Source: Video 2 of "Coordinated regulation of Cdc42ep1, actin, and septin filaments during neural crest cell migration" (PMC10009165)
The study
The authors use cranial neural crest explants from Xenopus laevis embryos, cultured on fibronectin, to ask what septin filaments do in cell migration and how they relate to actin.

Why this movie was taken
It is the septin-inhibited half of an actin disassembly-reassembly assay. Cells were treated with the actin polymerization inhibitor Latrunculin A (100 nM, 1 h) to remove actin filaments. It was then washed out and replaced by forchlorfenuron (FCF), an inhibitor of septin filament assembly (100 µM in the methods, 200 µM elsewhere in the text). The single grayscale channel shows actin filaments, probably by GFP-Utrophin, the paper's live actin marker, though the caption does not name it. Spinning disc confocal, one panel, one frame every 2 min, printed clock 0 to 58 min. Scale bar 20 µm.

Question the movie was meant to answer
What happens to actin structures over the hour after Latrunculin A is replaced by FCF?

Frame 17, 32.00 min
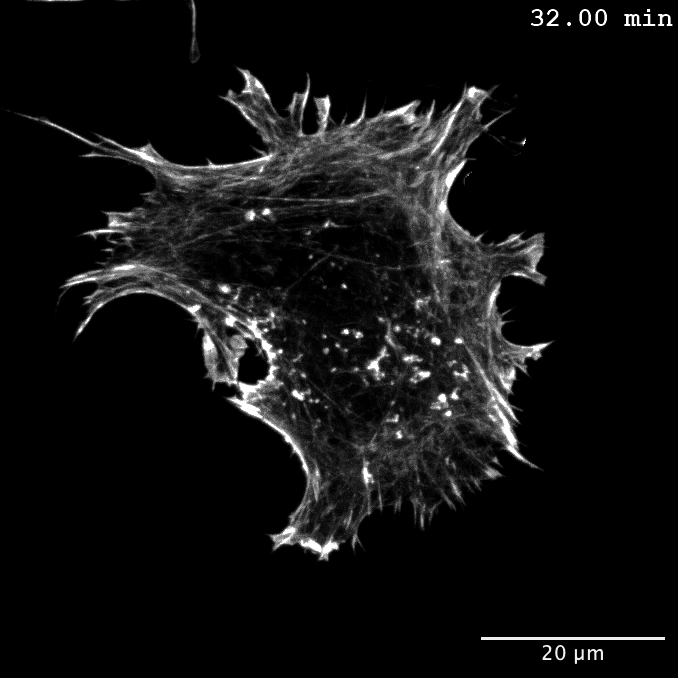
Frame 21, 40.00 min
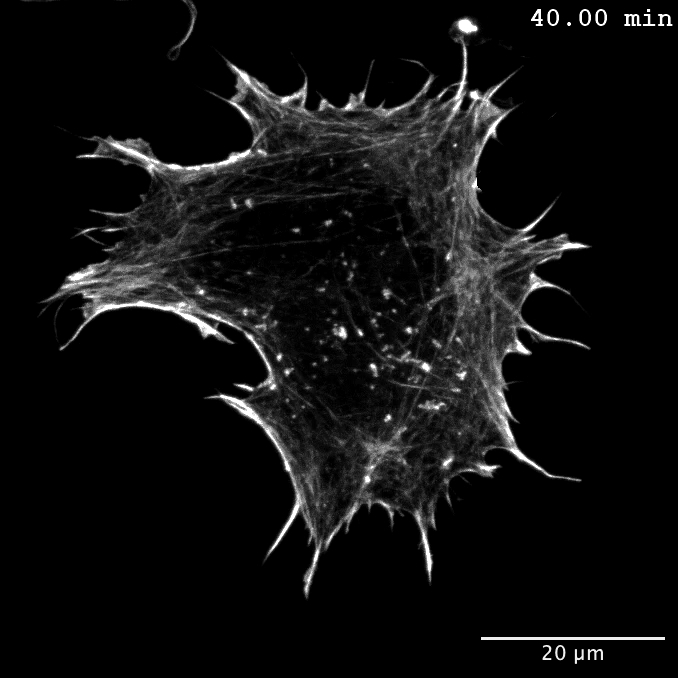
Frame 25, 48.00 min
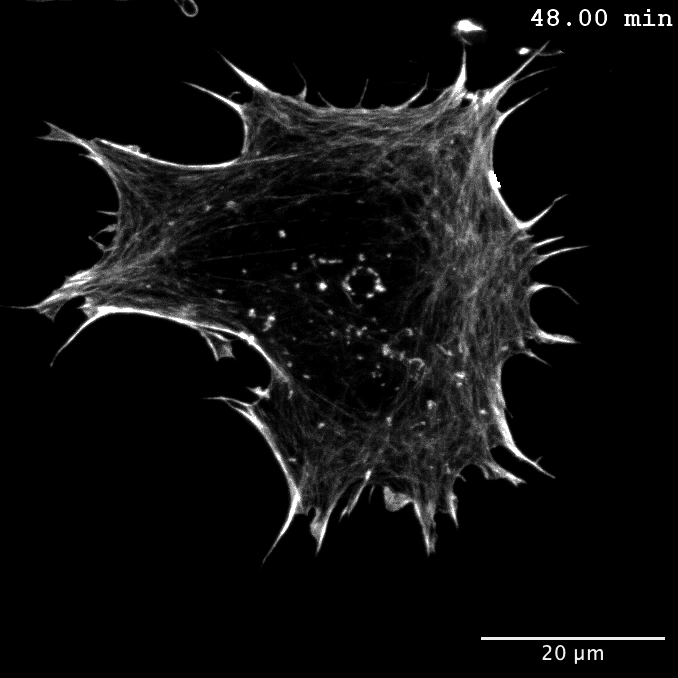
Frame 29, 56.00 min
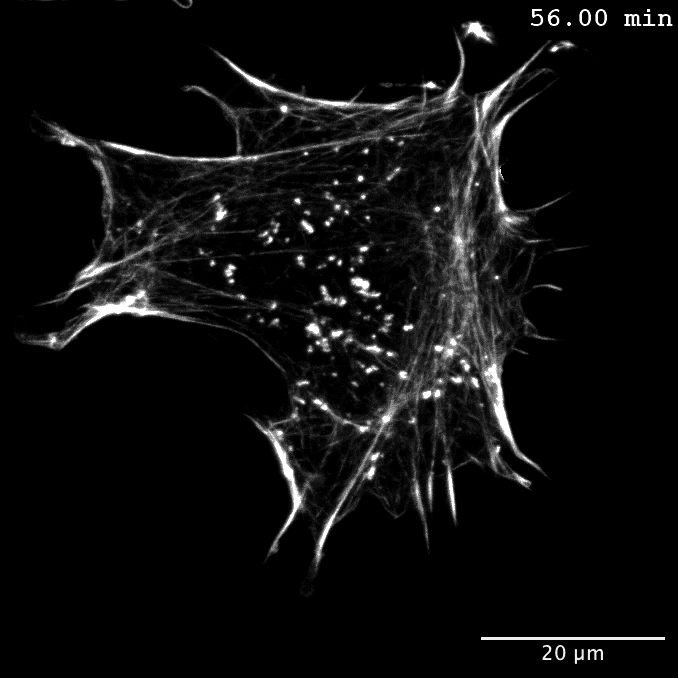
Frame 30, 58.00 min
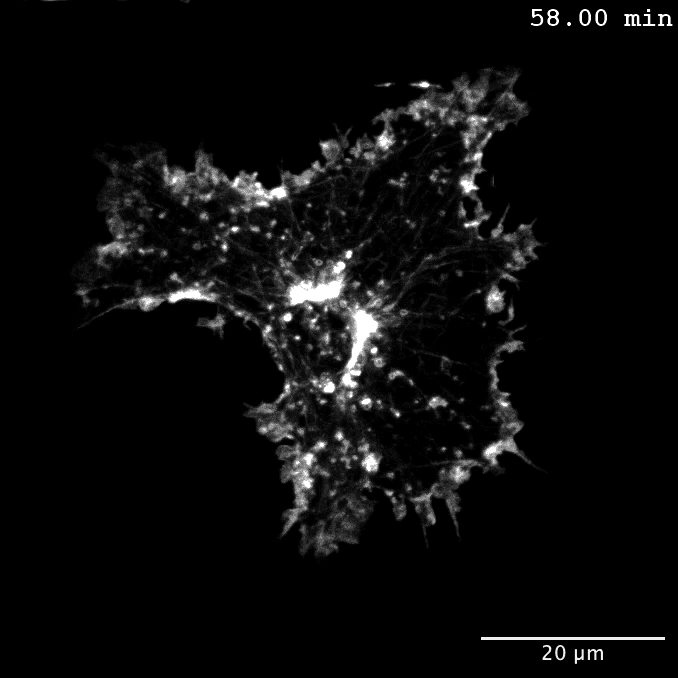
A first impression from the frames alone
Actin moves from the periphery to the centre within about 4 min, resembling a whole-cell actin reset. Seen: at 54 min (frame 28) the cell is spread and bundled. At 56 min the mesh is largely gone and the centre fills with foci. At 58 min most cables are gone, two dense central aggregates with radiating strands have formed, and almost the whole margin is frilly at once. The notes record only about a one-sixth fall in total signal, so actin is probably relocated more than lost. Established: in other cells a calcium influx (membrane damage, mechanical or light stress) can drive a minutes-scale shift of actin from cortex to cell interior, partly through the formin INF2. Inference: a calcium-triggered reset, or energy failure from FCF, fits redistribution with frilly margins as well as or better than a pure polymerization block. The notes do not consider calcium. An unstated drug change or time gap remains the main mundane alternative.

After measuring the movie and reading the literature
Treated cell's actin skeleton collapses abruptly at movie's end
In the last two frames of one recording, one frog neural crest cell given a septin inhibitor loses its actin mesh and then its cables while bright clumps appear inside it; the single event cannot distinguish a calcium-triggered reset from drug toxicity, light damage or an unlogged change in the experiment.

The cause of this event cannot be tested with the files: no raw time stamps, drug log, calcium, ATP or second FCF movie. What can be shown is one event in one cell (1 of 1 FCF movie; 0 of 5 movies without FCF).

A neural crest cell freed from Latrunculin A and placed in the septin inhibitor FCF rebuilds its actin, spreads, and settles from about 40 min; successive frames correlate at 0.81 rising to 0.90. Then it fails. At 56 min the mesh has thinned and the interior holds 27 bright foci instead of 6, while cables remain; at 58 min cables are gone, the edge is frilly nearly all round, and two dense masses with radiating strands sit centrally. The redistribution from 54 to 58 min is the largest two-frame shift in this movie and exceeds any found in the other five, though the double-knockdown and Septin7-knockdown cells show milder inward shifts. Focus and stage position broadly hold.

The reader's description needs trimming. The rim share in a fixed outline falls from 46% to 17%, but relative to its own outline the actin ends evenly spread, as early in recovery, not concentrated. A fifth of the signal is lost, not a sixth. The 54-56 min correlation drop alone is within the range of early frames. Movement of filaments is not shown.

A calcium-mediated reset matches poorly: it reverses within about two minutes, largely spares stress fibres and builds a web on the endoplasmic reticulum. Sparse sampling means it is not excluded. Mesh first, cables later, with scattered foci, is what blocked polymerization would give, and the authors describe such foci under Latrunculin. In the last interval a fragment above the cell disappears and a neighbour's process almost does, hinting at an outside disturbance or gap; but the fragment was joined to the cell in 8 of 10 frames and the process was already retracting. The movie is one frame shorter than the five others. FCF toxicity is nearly as likely: FCF lowered ATP by about 60% in another cell type, and a fixed FCF cell in Fig 3C has a dense actin mass.

Fig 3A shows other FCF cells and stops at 32 min. The paper reports fibres breaking into aggregates; only the abruptness in this one cell is left as new. The imaging log should be checked first.

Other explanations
(a) FCF toxicity, energy failure or drug-sensitised light damage ending in contractile collapse, about 33%. For: occurs near 1 h of drug plus imaging; FCF lowered ATP by about 60% and inhibited respiration in endometrial cancer cells; a fixed FCF cell in Fig 3C has a dense actin mass with thin radiating strands. Against: no ATP or viability data; the frilly margin looks like active protrusion; 0 of 5 non-FCF movies with the same interval collapse, so light alone is unlikely (laser doses unknown).
(b) Calcium-triggered actin reset, about 12%. For: edge loss with interior gain; septins are linked to calcium entry (abstracts only). Against: the published reset reverses in under about 2 min, leaves stress fibres much less affected and builds an ER/perinuclear web; here the change deepens over two intervals, cables go and the interior holds foci, then two clumps. FCF's AMPK effect was calcium-independent in another cell type. At 2-min sampling a brief reset, or two, could be missed, so it is not excluded.
(c) Septin loss itself destabilising fibres, as the authors say, about 12%. For: matches their text; the Septin7-MO cell (Video 8) shows a milder inward shift at frames 27-29 (ratio -0.091, enrichment +0.33) with a central aggregate. Against: that cell keeps its fibres and reverses the shift by frame 31, and the FCF cell was steady for about 15 min before failing.
(d) Focus, stage or splice alone, about 3%: sharp strands, overlapping outline, remnant in place.

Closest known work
Nearest, opened: PMC10009165 (source): same assay and drug; reports fibre break-up into aggregates under FCF. Left as new: only that in this 1 cell the break-up is abrupt, whole-cell and two-step at 54-58 min. PMC5140269 (opened, passages): calcium-mediated actin reset; same = cortical loss with interior gain in minutes; differs = reverses in about 2 min, stress fibres mostly spared, ER web, blocked by Latrunculin A. PMC10931130 (opened, passages): FCF inhibits respiration and lowers ATP; no actin collapse in passages read. PMC7016606 (opened, passages): septin-independent FCF effects on epithelial migration; no such collapse in passages read. Abstract only: PMC13080067 (FCF, mitochondrial fragmentation), PMC9558009 (actin shift in neurons under 5 min after NMDA), PMC4894974 and PMC5156677 (septins and calcium entry).

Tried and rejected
Focus loss, stage jump and bleaching as sole cause: unlikely. Repeat in five other movies: none. Same redistribution measure run on all movies: the FCF step is largest, but Video 10 reaches -0.124 and Video 8 -0.091/+0.33, multi-cell or fast-reshaping fields leave only 11-19 valid steps in Videos 1, 9 and 10, so specificity rests on few steps. Step correlation alone is not specific (Video 9 down to 0.21). Outside objects as a clean test for a gap or medium change: equivocal, fragment joined to the cell and process already leaving. Flow tracking of inward movement not attempted: 2-min steps do not allow it. Literature searches for a comparable FCF or light-triggered collapse found none.

